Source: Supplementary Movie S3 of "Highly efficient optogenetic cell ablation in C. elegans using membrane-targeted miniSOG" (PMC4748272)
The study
The authors work with miniSOG, a genetically encoded protein that generates reactive oxygen species (singlet oxygen) under blue light. They express it in chosen tissues of living C. elegans, target it to different places in the cell, and compare animals before and after illumination.

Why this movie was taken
It is one of a series comparing versions of miniSOG in the adult epidermis. Here the col-19 promoter drives PH-miniSOG, in which a PH domain from rat PLC-δ targets miniSOG to membranes. Two panels are shown side by side: left, "before illumination"; right, "after illumination", immediately after 2 min of blue light pulsed at 2 Hz (460 nm LED, about 2 mW/mm²). The animals are adults lying freely on an agar plate. The view is plain greyscale at low magnification; no fluorescent marker is shown. Each panel has its own clock, running from 00:00 to 01:00 (apparently min:s; 61 frames, so about 1 s apart). No scale bar is visible in the frames seen. Whether the same individuals appear in both panels is not stated.

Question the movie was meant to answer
How do the posture and movement of these animals compare before and after blue light?

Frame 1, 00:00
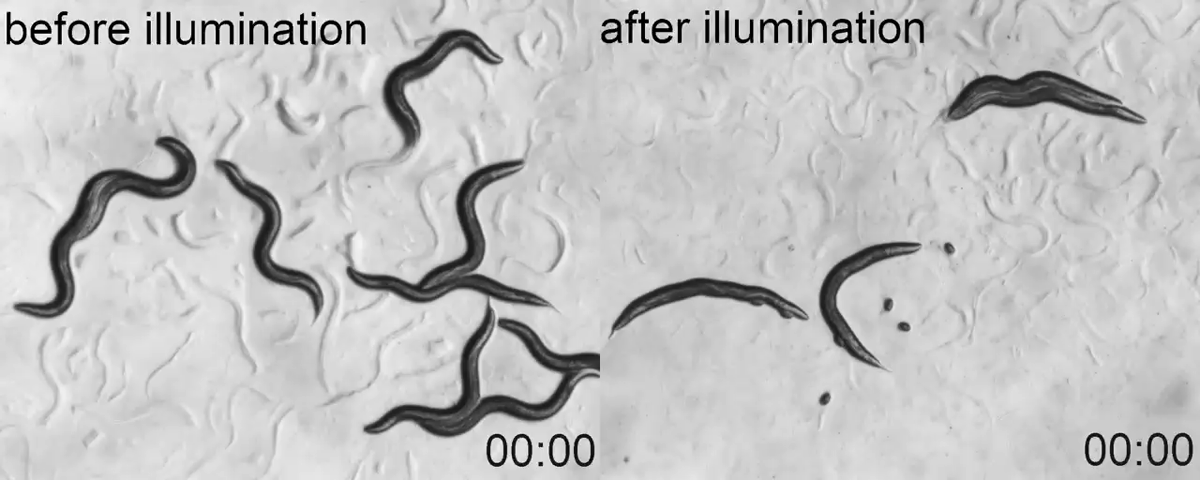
An adult C. elegans crawls by passing dorsoventral bends along its body: motor neurons contract the body-wall muscles on one side while relaxing the other, working against internal pressure and an elastic cuticle. The epidermis, largely the hyp7 syncytium, secretes that cuticle, helps maintain osmotic balance and transmits muscle force to the cuticle through hemidesmosome-based attachments (PMC4351089). Here the adult epidermal col-19 promoter drives miniSOG, whose PH domain binds PI(4,5)P2, mainly at the plasma membrane. Singlet oxygen acts close to where it forms, so blue light should oxidise epidermal membranes first. The experiment asks whether injuring this non-neuronal, non-muscle tissue changes whole-animal posture and movement.

Before illumination, the animals hold alternating dorsal and ventral bends, and sinuous tracks on the agar record earlier crawling; the neuromuscular system and body wall appear able to support normal undulation. After illumination, two animals lie in single shallow or C-shaped arcs, and the dark form beyond them, perhaps two animals side by side, is only weakly wavy. The two arced bodies are about as long and thick as the animals before illumination, so gross loss of turgor is not evident. The small ovals nearby have the size of laid eggs, and the bumps on both arced bodies could be adhering eggs or body-wall damage. The postures suggest that coordinated bending is lost, but one frame cannot establish paralysis or its cause.

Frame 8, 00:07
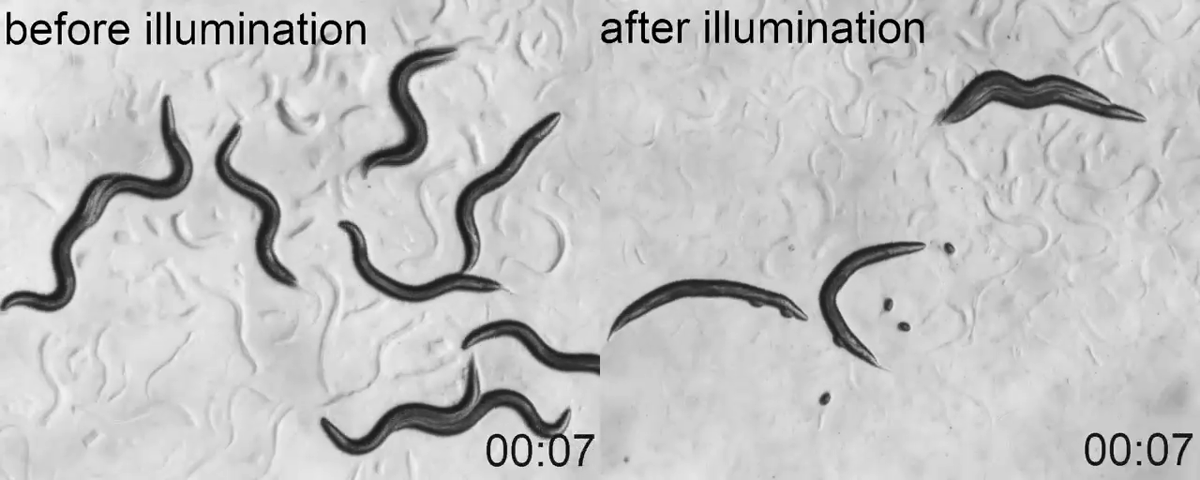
Before illumination, the neuromuscular system is driving active crawling and switching direction. The uppermost adult first pushes its far end outward, then from about 00:05 backs up, its trailing end sliding into the groove it had left in the agar. Bends keep their alternating pattern as the body moves, as expected when the motor circuit passes contraction from one muscle segment to the next. Two touching neighbours also slide past each other, and several tips swing from side to side.

After illumination, the two curved adults stay in place for seven seconds with only faint, brief kinks, so lost propulsion now looks more likely than a chance pose. The dark form beyond them, which its two separate tips suggest is a pair, is less inert: its shallow crest and trough shift along it by roughly a tenth of its length, while the pair slides about 3% of a body length the opposite way. At least one member therefore still passes a bend along its body, though far more slowly than the animals before illumination. Oxidised epidermal membrane may leak ions and water or weaken the support of the muscles beneath, but weak neural drive would look the same here.

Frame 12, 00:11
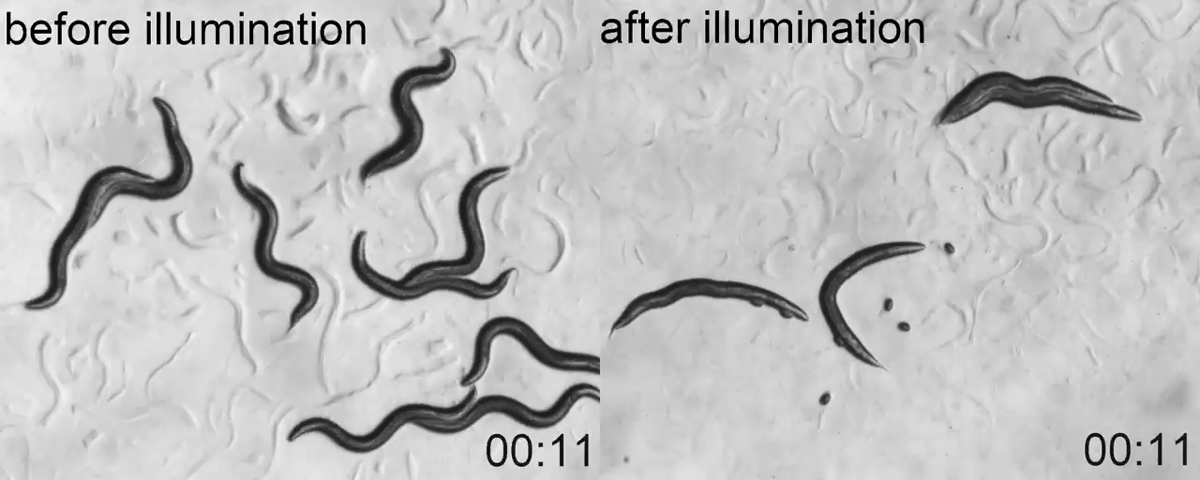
Before illumination, the motor circuit is still producing travelling bends and quick changes of head or tail posture. One member of the touching pair slides through its own bends, pushing its leading end along its neighbour and leaving a fresh groove behind. Its curves stay nearly fixed on the agar as it advances, so contraction is passing rearward along the body at about crawling speed, giving propulsion with little slip. The uppermost adult pauses after backing up: one end, probably the head, hooks tightly, reopens and flips the other way within four seconds. Such deep bends often accompany reorientation after reversal, though no full turn follows here.

After illumination, no animal makes clear headway. The far pair's crest and trough continue to edge along it, but they are shallow and the pair shifts by only a few per cent of a body length at most. In the shallow-arched adult a faint kink, less than a third of the body's width high, moves from the middle toward the tapered end between about 00:08 and 00:12; the C-shaped one flicks a tip. Some muscle contraction, and even some passing on of bends, therefore probably persists at very low amplitude. That favours severe impairment over complete paralysis, but still cannot separate poor muscle anchorage or turgor from weak neural drive.

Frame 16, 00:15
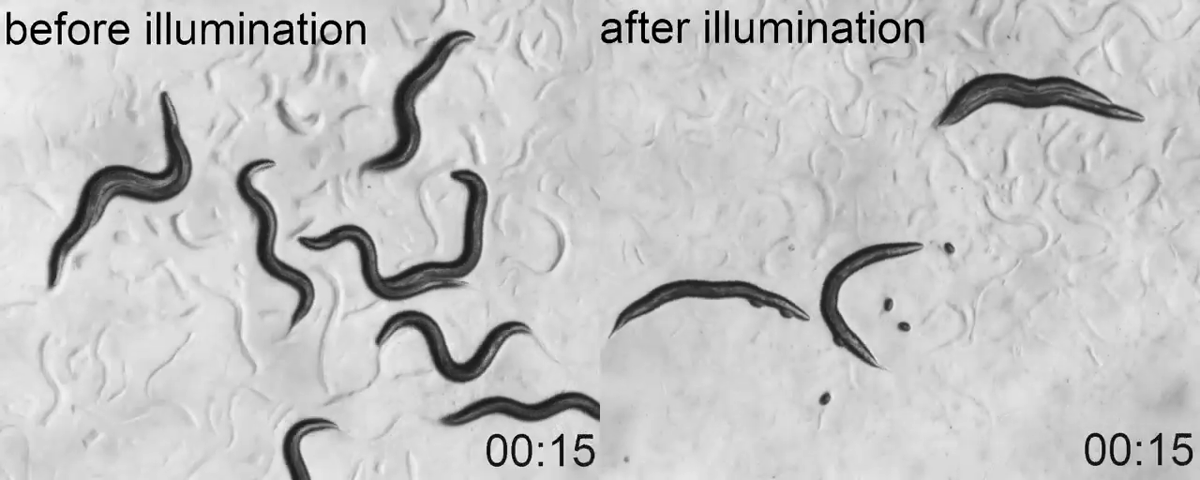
Before illumination, motor neurons and body-wall muscles are producing sustained forward crawling. The animal entering near the separating pair shows how: from about 00:13 its head makes a new bend about every second, and successive body segments bend at the same places on the agar, so a travelling contraction wave gives thrust with little slip. The pair's leading member crawls off the field at roughly a fifth to a quarter of a body length per second, while the central adult slides farther along its neighbour. That neighbour's free tip swings from one side to the other without travelling, probably head steering. The uppermost adult extends its hooked end again, consistent with resumed forward movement.

After illumination, the far pair's bends become shallower and nearly stall, and its ends barely shift, so its weak wave comes in bouts rather than as a steady rhythm. The two arced adults stay in place with brief, faint flexing. No animal gains ground in these seconds, strengthening the case for lost propulsion. The bumps on the arced bodies do not change, as expected of adhering eggs or of a fixed irregularity in the body wall.

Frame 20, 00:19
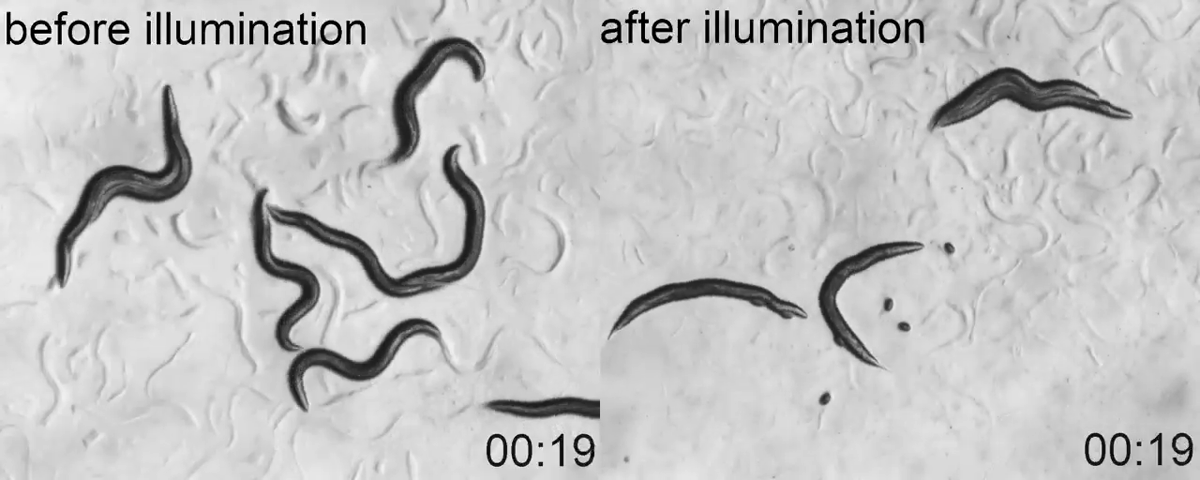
Before illumination, the motor circuit sends a contraction wave along most of the lower adult in about four seconds, roughly a fifth of a body length per second. A bend starting behind its leading end stays nearly fixed on the agar while the body slides through it, reaching the trailing end as two newer bends form ahead. The uppermost adult's trailing end also advances, confirming resumed forward travel. The animal beside the central pair begins sliding the other way along its curves before a neighbour's tip touches it, so that contact did not trigger the movement.

After illumination, residual motor activity becomes clearer: the far pair's shallow wave deepens into a distinct bend and trough that move about a tenth of its length along it in three seconds, while the pair slips some 3% of a body length the opposite way. At least one member can still contract muscle and pass the bend on; close contact may carry its partner passively. Travel is small because the wave is slow and shallow and slips on the agar. The two arced adults also twitch around 00:18-00:19, one kinking near its blunter end and the other denting one arm of its arc, but both stay in place. This weak propulsion does not separate poor body mechanics from weak neural drive.

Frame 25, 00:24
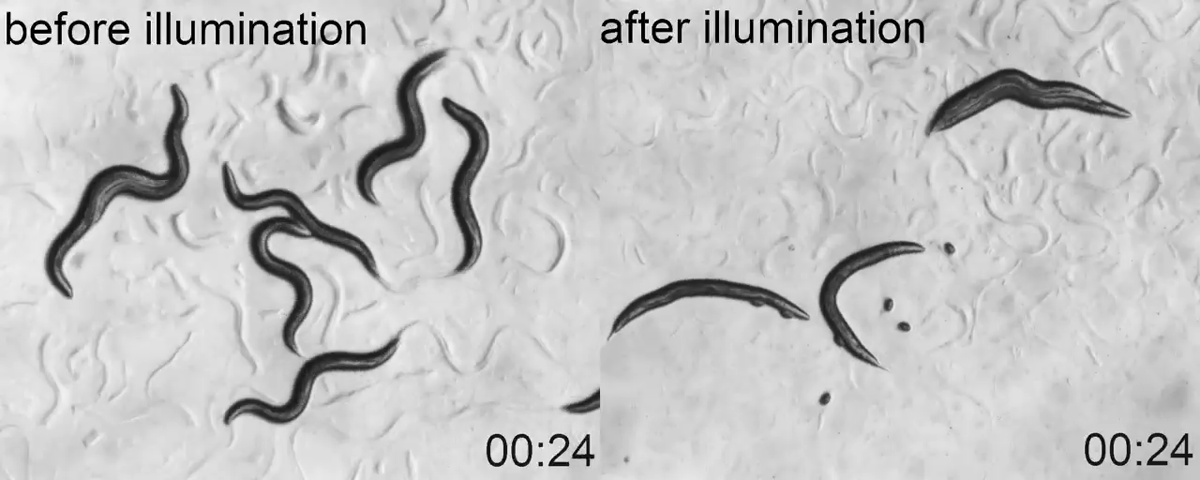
Before illumination, the motor circuit switches from forward crawling to backing within seconds. The uppermost adult sweeps its head from side to side and extends it until about 00:22, when the tip comes very near a neighbour's. By 00:23 it is reversing, with its tail leading and curling into a new bend by 00:24. Nose touch is known to activate sensory neurons that drive backward command interneurons, so contact could have triggered this, but spontaneous reversal is equally possible. The central pair crawls apart by about 00:22, each adding bends at its leading end. One slides across a neighbour without stopping.

After illumination, the far pair's trough and crest, which had moved to about the middle of its length, almost stop there and begin to flatten. The wave thus loses depth before it completes its passage, as weakening contraction or yielding to elastic recoil would produce, and the pair's slide nearly stops with it. The C-shaped adult bends its free tip one way and then the other at 00:22-00:23, so muscles near that end still respond, yet it does not move from its place. Impairment remains severe and uneven. This does not separate failing neural drive from an epidermis or cuticle that can no longer support muscle force.

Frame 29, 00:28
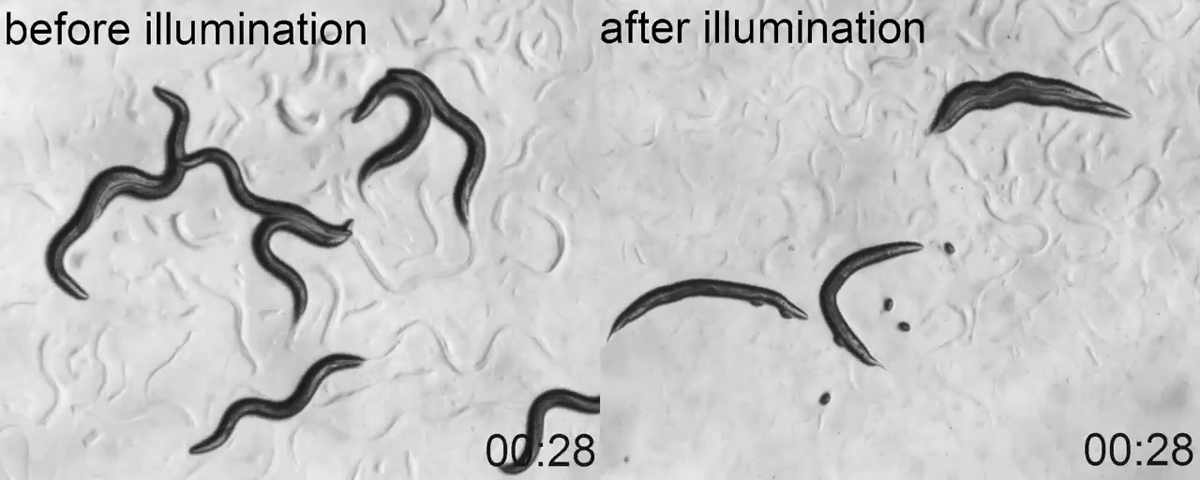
Before illumination, the motor circuit completes a reversal-then-turn, the standard way *C. elegans* changes course. The uppermost adult backs up until about 00:25. By 00:26 its head hooks sharply to one side, and it then drives forward around that bend as its tapered tail is drawn in behind. Unlike the hooking near 00:11, this one redirects travel. Its neighbour's head reaches its side at about 00:26, when the hook is already present, so touch is not clearly the trigger. Elsewhere, the central adult slides past a neighbour in the opposite direction, and a newcomer crawls in with full bends, so body-wall muscle and its epidermal anchorage still transmit force well.

After illumination, the far pair's old trough flattens near the middle while a new bend forms, from about 00:26, close to the end where the earlier one was first seen. The motor system can therefore still start a second wave, roughly half a minute into the recording, although the pair stays in place for now. The shallow-arched adult kinks briefly near its blunter end at 00:27 and the C-shaped one keeps its arc, consistent with sustained loss of propulsion; these postures do not reveal whether nerve, muscle or body wall limits the movement.

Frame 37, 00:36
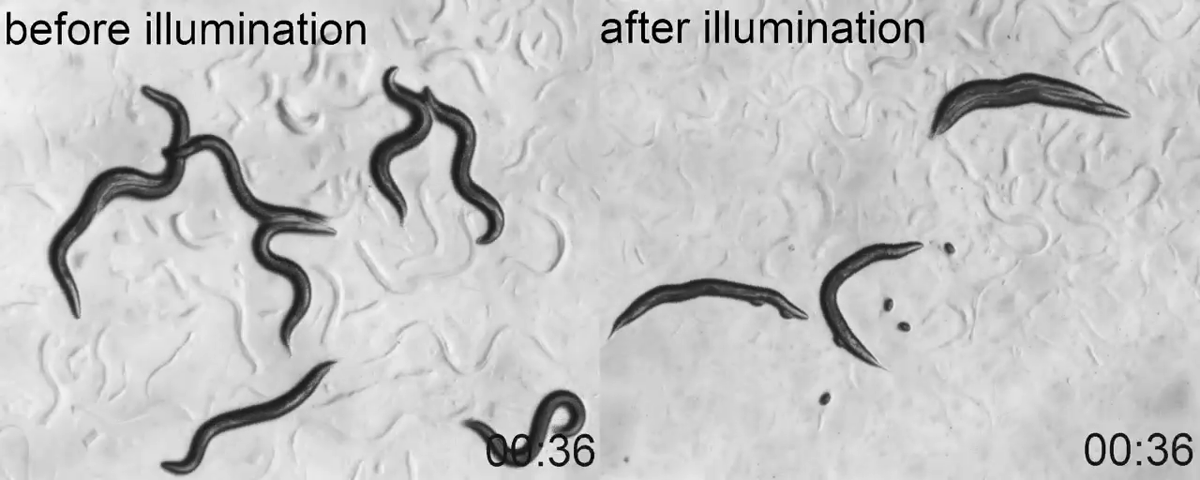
Before illumination, the motor circuits of three nearby animals flip their direction of travel almost together. Until about 00:32, the uppermost two slide through their overlapping bends and the central adult extends a tip that meets or nearly meets one of theirs. By 00:33-00:35 all three run back the opposite way, the uppermost two with fresh bends at their former trailing ends, the central adult by a shorter distance. Touch could have triggered this by switching command interneurons between forward and backward drive. The near-synchrony also fits a shared stimulus such as plate vibration, known to evoke reversals, or coincidence. The newcomer at the field's edge meanwhile folds into a deep loop and opens it by 00:37. The broad form to the left, apparently two adults lying partly side by side, mostly swings its ends, so quiet pauses are part of normal behaviour too.

After illumination, the far pair's new bend creeps slowly away from the end where it formed, while the older one fades. A separate kink near the opposite end at 00:31 is gone within about two seconds. The shallow-arched adult flexes near 00:35-00:36 and the C-shaped one twitches at 00:33 and 00:36. Residual contraction persists with almost no thrust, and nothing here distinguishes weak neural drive from a body wall that cannot transmit force.

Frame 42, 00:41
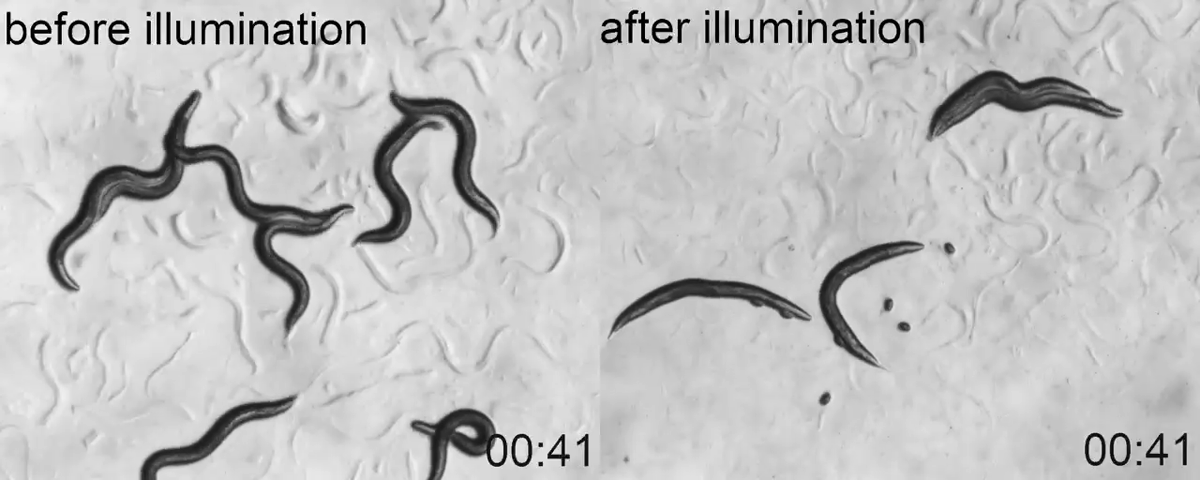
Before illumination, the motor circuits of the uppermost pair switch direction again. Until about 00:38 one adult extends beyond its partner; by 00:39-00:40 it is backing out, its former trailing end leading with a fresh bend. Its partner also turns back, drawing in its hooked lower end as the other end slides over its neighbour. The lowest adult keeps crawling out of view throughout, so a plate-wide vibration is an unlikely cause here. Mutual touch is plausible, though not proven. The animal at the field's edge coils again until one end crosses its own body by 00:40, resembling a deep reorientation turn and showing how far normal muscles and body wall can bend.

After illumination, the far pair's second bend sinks into its deepest trough yet while moving about a tenth of the pair's length along it in four to five seconds. That is about 0.02 lengths per second, some ten times slower than the fifth of a body length per second seen in a crawling adult before illumination. The pair slips about 2% of a body length the opposite way, the same direction as before. At least one animal is thus generating a real, propagating wave, but with too little speed and depth for effective thrust. The shallow-arched adult kinks at 00:39-00:40, then smooths; the C-shaped one twitches a tip and stays in place.

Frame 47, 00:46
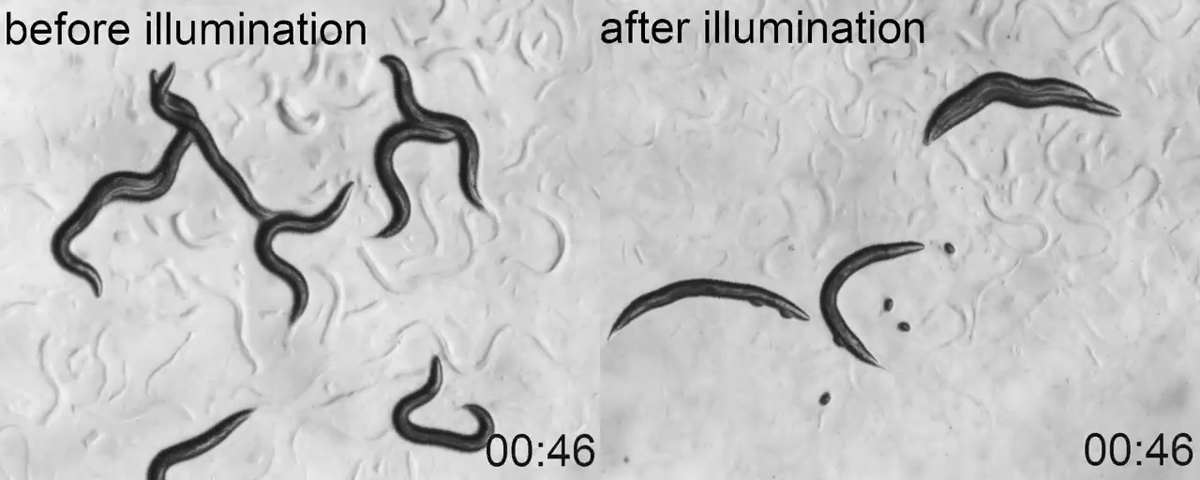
Before illumination, the adult at the field's edge completes what is probably an omega turn, the deep bend *C. elegans* uses to change course. Its end, probably the head, extends from the coil at 00:42 and curls away from the body by 00:43. The rest of the body slides through the loop, which is open by 00:46 with that end heading a new way. This supports my earlier reading of the coil and shows that the muscles, turgor and elastic cuticle can make and reverse extreme curvature within seconds. Meanwhile, one of the joined adults draws its trailing end off the central animal as its body straightens, and the lowest keeps leaving.

After illumination, the far pair's trough slows near the same part of the body where the first wave had stalled, then shallows over about four seconds, and the pair's small slide ends. Twice, then, a bend has formed near one end, moved part of the way along and died out before reaching the other. The motor rhythm survives in a slow, incomplete form, so what is most reduced is the wave's speed, depth and reach rather than propagation altogether. The shallow-arched adult peaks briefly at 00:43 and the C-shaped one dents one arm at 00:44, both without moving from their places, so impairment remains uneven and its cause open.

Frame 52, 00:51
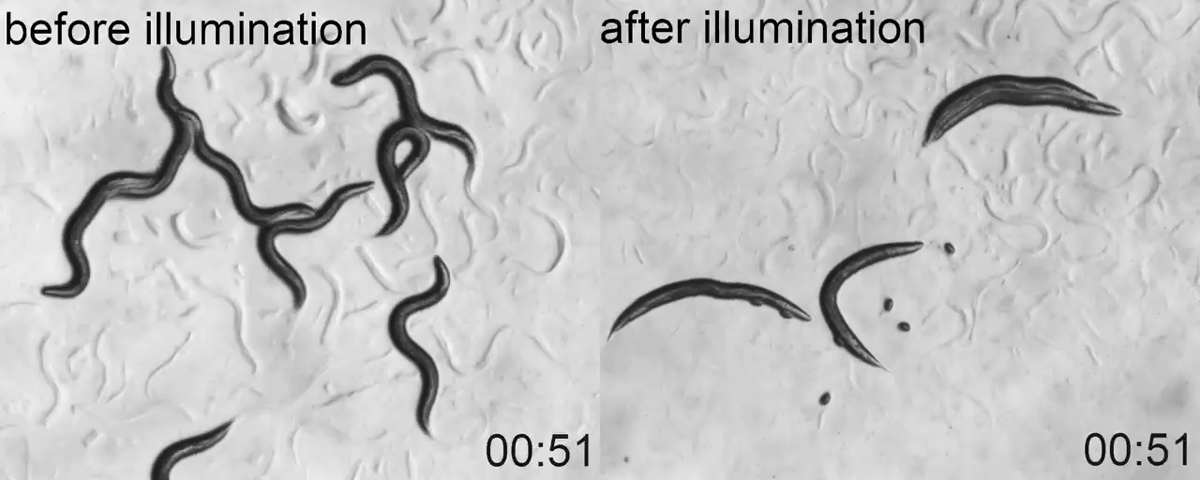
Before illumination, the motor circuit turns the edge adult's omega turn into a forward run. The end that left the coil now leads, hooking to alternate sides from 00:47 to 00:51 while the curled trailing end is drawn in and straightens, which supports my reading of it as the head. The turn has therefore reset the animal's course, and regular undulation resumes within a second or two.

Of the uppermost pair, one adult probes past its neighbour until 00:48, then seems to back briefly as its far end slides out. By 00:50 its probing end curls, and by 00:51 it closes a loop against its own body, probably another reversal-linked turn. The central adult resumes sliding forward.

After illumination, the far pair's second wave has faded: the remaining dip smooths into a nearly plain arch, as muscle relaxation or elastic recoil would produce, apart from small kinks near the end with two tips. The shallow-arched adult flexes most clearly at 00:47-00:48, in the third of its body nearer its blunter end, and the C-shaped one twitches at about 00:48-00:50. Local contraction therefore continues in every animal, but no deep bend is under way and none gains ground; the cause remains open.

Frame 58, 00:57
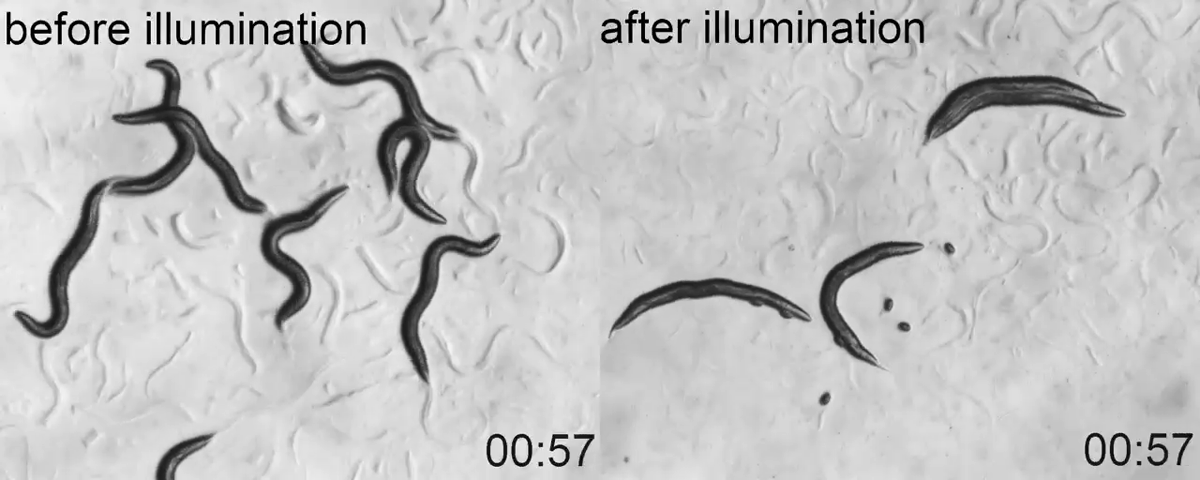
Before illumination, the motor circuit carries the looped member of the uppermost pair through its turn, supporting the earlier reading of a reversal-linked omega turn. Its probable head slides along its own body, emerges beside the tail by 00:55 and leads away by 00:57 as the tail is drawn in; in omega turns the head usually slides along the ventral side in this way (PMC3614513). Its partner crawls forward, away from it. The former edge adult swings its head to the other side at about 00:53, then drives forward around that bend. The central animal starts to slip backward as its neighbour crawls on, and they separate by about 00:56. At the left, the broad form resolves into two adults as one crawls off, drawing its tail from beneath the other.

After illumination, the far pair keeps a plain arch, so its slow waves have stopped for now. The shallow-arched adult makes one of its sharpest movements: its tapered end, probably the tail, kinks abruptly at 00:53 and relaxes by about 00:56. The C-shaped one dents one arm at 00:56. Muscle can still contract locally, without propulsion. Blue light alone is known to provoke escape through the LITE-1 receptor (PMC12135013); such stillness is therefore more probably miniSOG injury than a normal light response, although no non-miniSOG control appears here.

